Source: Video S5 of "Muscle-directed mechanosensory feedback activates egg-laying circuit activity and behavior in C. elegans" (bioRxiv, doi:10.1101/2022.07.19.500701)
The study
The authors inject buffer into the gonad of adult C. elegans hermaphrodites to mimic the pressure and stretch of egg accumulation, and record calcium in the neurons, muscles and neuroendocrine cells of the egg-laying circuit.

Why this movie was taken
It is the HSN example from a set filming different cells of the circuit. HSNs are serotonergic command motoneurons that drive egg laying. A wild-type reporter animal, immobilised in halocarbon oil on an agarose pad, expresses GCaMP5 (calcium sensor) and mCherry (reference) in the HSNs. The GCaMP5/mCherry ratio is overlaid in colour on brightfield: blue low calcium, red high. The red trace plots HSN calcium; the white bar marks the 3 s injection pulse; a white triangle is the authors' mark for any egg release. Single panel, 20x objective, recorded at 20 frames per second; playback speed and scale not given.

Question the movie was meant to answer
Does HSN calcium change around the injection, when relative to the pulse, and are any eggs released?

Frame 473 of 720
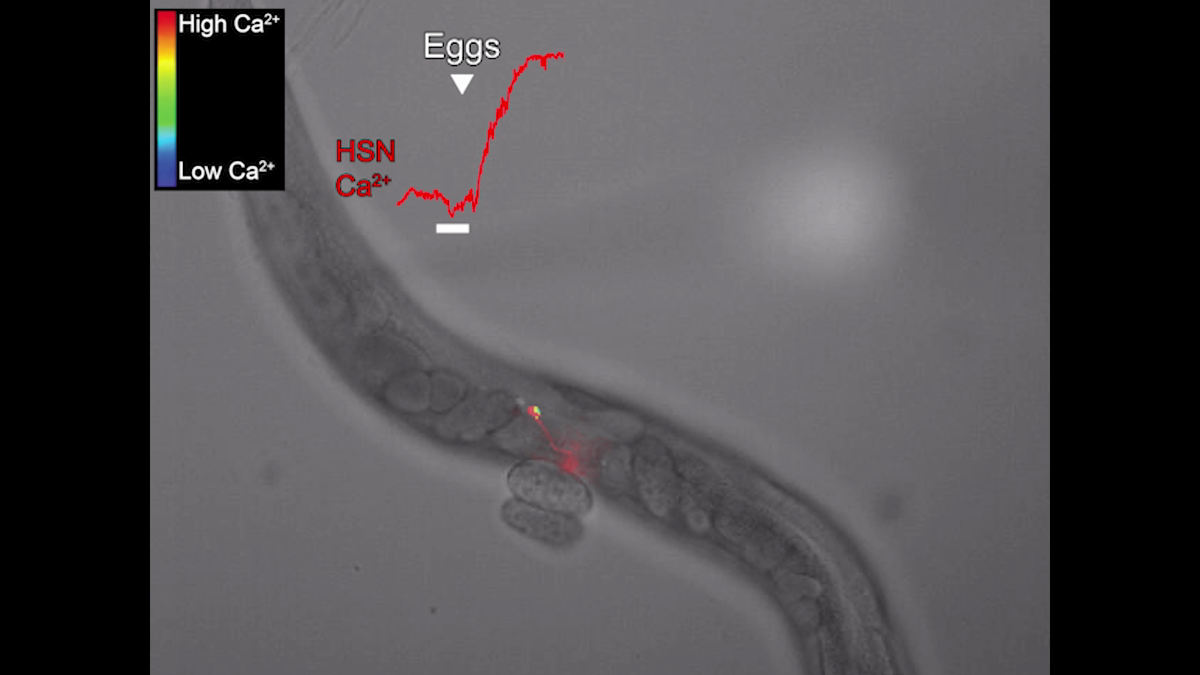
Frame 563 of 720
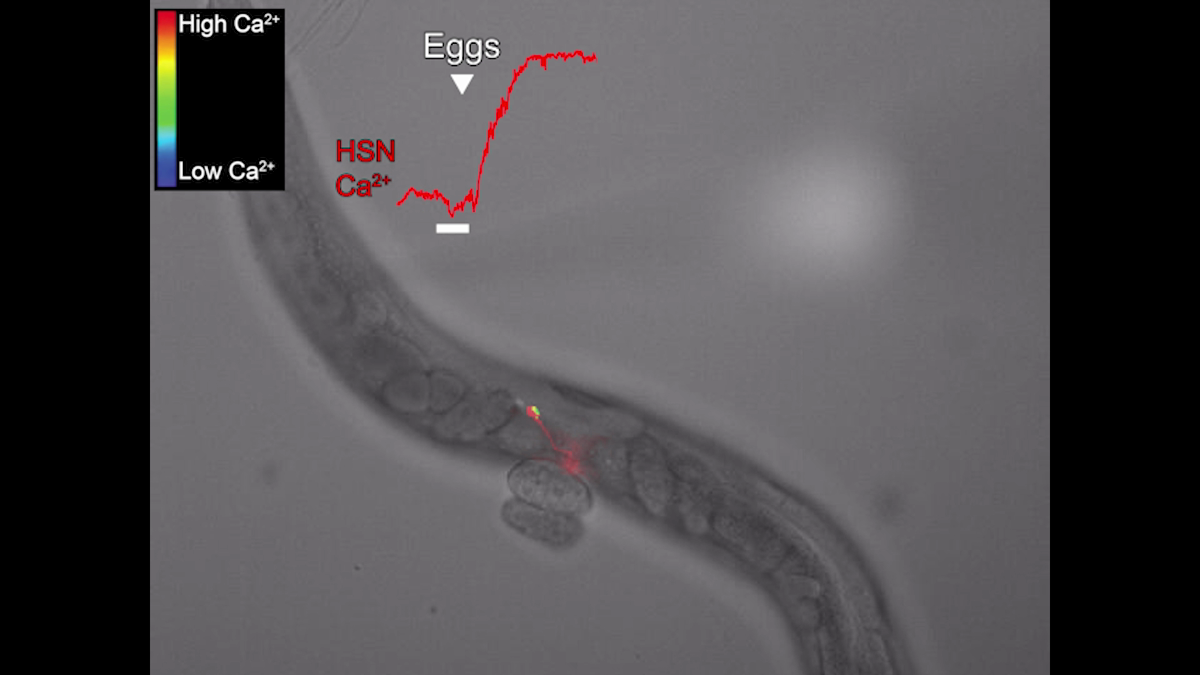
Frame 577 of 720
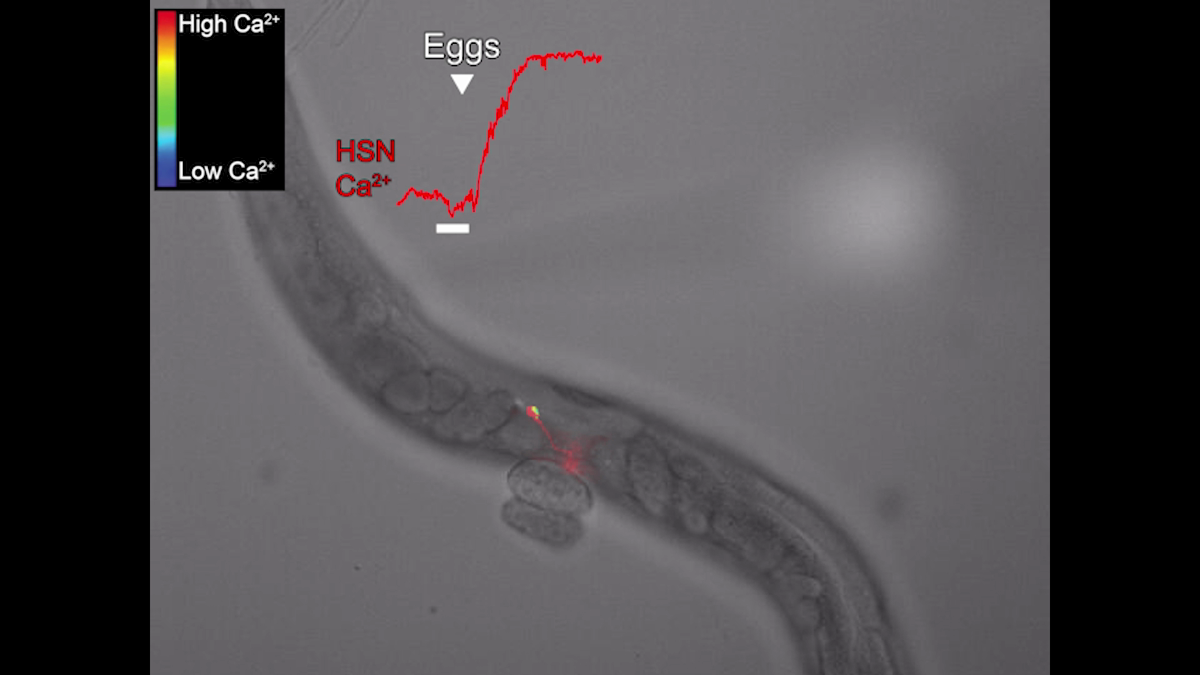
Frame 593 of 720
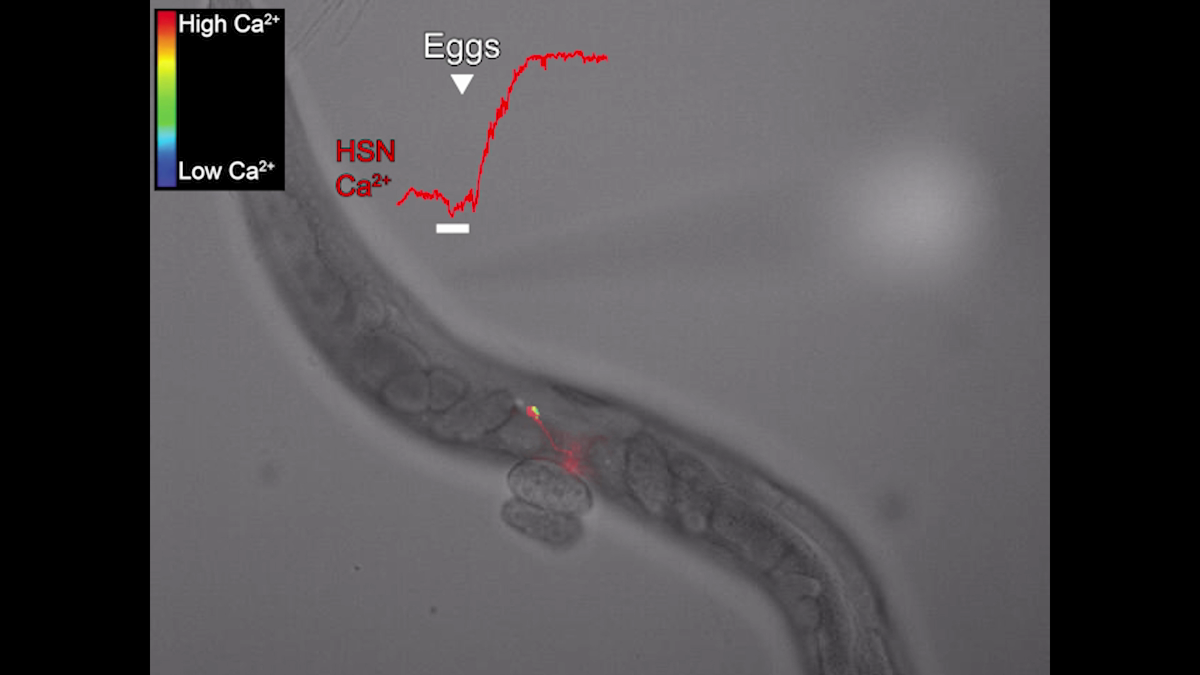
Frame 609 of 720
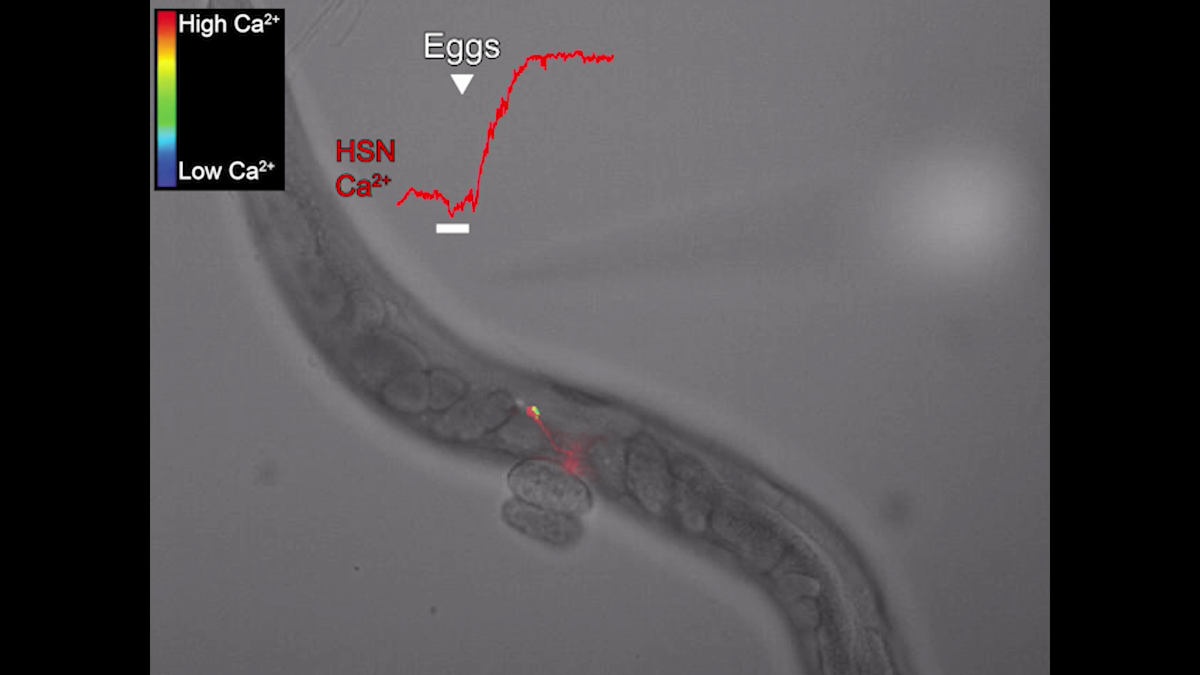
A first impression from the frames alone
HSN calcium stays near its peak long after a short pulse and outlasts needle withdrawal. Seen: the trace flattens at about frame 411-431 and sags only slightly by 719, while the needle shadow retreats from about 575 onward without an abrupt fall in calcium. Known: HSN transients in behaving animals last only seconds. Inference: retained stretch, muscle feedback or self-sustained HSN activity could hold it; sensor saturation, slow clearance or cell damage could also do so.

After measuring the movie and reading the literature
Egg-laying neuron calcium outlasts a brief injection
In one worm, calcium in the neuron that commands egg laying climbed slowly after a 3-second injection and stayed above 90% of its peak to the end of the clip, even as the needle left; the paper already describes and plots this long response, and shows it fading on average over the following minute.

What cannot be tested comes first. There is one HSN movie and one animal, no separate sensor and reference channels, no needle-only control, and the clip ends before recovery. The cause of the long calcium signal is therefore open.

What is seen is solid for that one cell. HSN calcium dips during the 3 s pulse, reaches half-maximum about 8 s after onset, and from frame 381 to 719 stays between 91% and 99% of peak. It is at or above 90% for 17.4 s, limited by the end of the clip. Soma colour, measured apart from the drawn trace, agrees. The needle moves from about frame 573 and is well clear by 609-659. There is no step in calcium or in body position at that time. A slow sag of 0.7-0.9% of peak per second is present, and cannot be tied to withdrawal.

The plain explanation is a slow response cut off by the clip. The authors' average of 20 HSNs shows the same plateau (Fig 2E), and their longer average declines over the next minute, with decay near 35 s by eye (Fig 2K). The text already says injection responses last longer and decay more slowly than in behaving animals, where HSN transients last about 4 s at half-maximum.

Retained fluid is a possible mechanism. One body-width profile stays at 106 pixels before and after withdrawal, against 101 before injection, and the paper's area data agree. Several results count against it as the full cause. Muscle calcium falls while volume stays high. A muscle prodded for 1 s, with no fluid, still holds 87% ten seconds after its peak. HSN decay times do not differ significantly without normal muscle or myosin. Slow clearance is nearly as likely.

The plateau is not shown to be special to HSN. At 10 s after peak HSN is at 91%, prodded muscle 87%, uv1 68%, dye-movie muscle 57% and VC 41%, one cell or cell group each. The averaged uv1 response also plateaus (Fig 2C).

A possible difference between cell body and vulval terminals is weak: terminal brightness falls by half of its rise, but hue hardly changes and soma area also shrinks, so dimming or focus may explain it.

Nearest known work is the source preprint itself. All that is left is that, in one animal, needle withdrawal causes no visible drop, which I did not find stated there. Verdict: real, already plotted, low interest.

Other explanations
1. Slow calcium or sensor clearance in an immobilised animal: ~0.35. For: the 1 s prod also decays slowly; Collins 2016 says HSN calcium 'decayed slowly'. Against as sole cause: HSN transients in behaving animals last ~4 s at half-maximum with GCaMP5. The authors suggest loss of locomotor phasing.
2. Sensor or display saturation: ~0.15 contribution. For: clipped red soma. Against: the trace fluctuates and sags; some peaks in Fig 2K reach about 3 dR/R. Not tested directly.
3. Self-sustained HSN firing: ~0.1. No voltage; untested.
4. Cell damage: ~0.05. The wild-type mean recovers (Fig 2K); this animal's recovery is unseen.
5. Muscle feedback setting the duration: ~0.1. egl-17 lowers HSN amplitude, unc-54 does not, and decay times do not differ significantly in either (Fig 2K): this went against muscle feedback as the cause of the duration.
6. Repeated frames, drift or focus making the plateau: ~0.03.
Mechanisms can overlap, so these do not sum to 1.

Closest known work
Nearest: source preprint 10.1101/2022.07.19.500701 (opened): same experiment, same prolonged HSN response. Left over: only that, in 1 animal, withdrawal causes no visible step.
PMC5142809 (opened): HSN in behaving worms, ~4 s at half-maximum, bursts every ~20 s; no injection.
PMC12633729 (opened): same lab, osmolarity and pressure, cites the injection result; no HSN plateau in passages read.
PMC10081309 (opened): discrete HSN peaks in bursts; no stretch-evoked plateau in passages read.
Searches in checks gave nothing closer.

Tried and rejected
'Only HSN stays above 90%' as an HSN-specific property: narrowed. It holds at 10 s in 1 of 5 movie cells, but prodded muscle is at 0.87 and the uv1 average in Fig 2C (n = 19) also plateaus.
'Slow decay in 5 of 5 other movies': withdrawn, since VC falls to 0.41 and dye-movie muscle to 0.57 in 10 s.
Mid-posterior width: rejected, the edge detector jumped (112 to 79 px). Internal band change near 577 in the kymograph: no body event visible at 551-593.
VC trace failed twice, redone in checks. DMSO-muscle time axis is unreliable (residual 154 frames).
Repeated frames and a withdrawal-locked jump: none found.

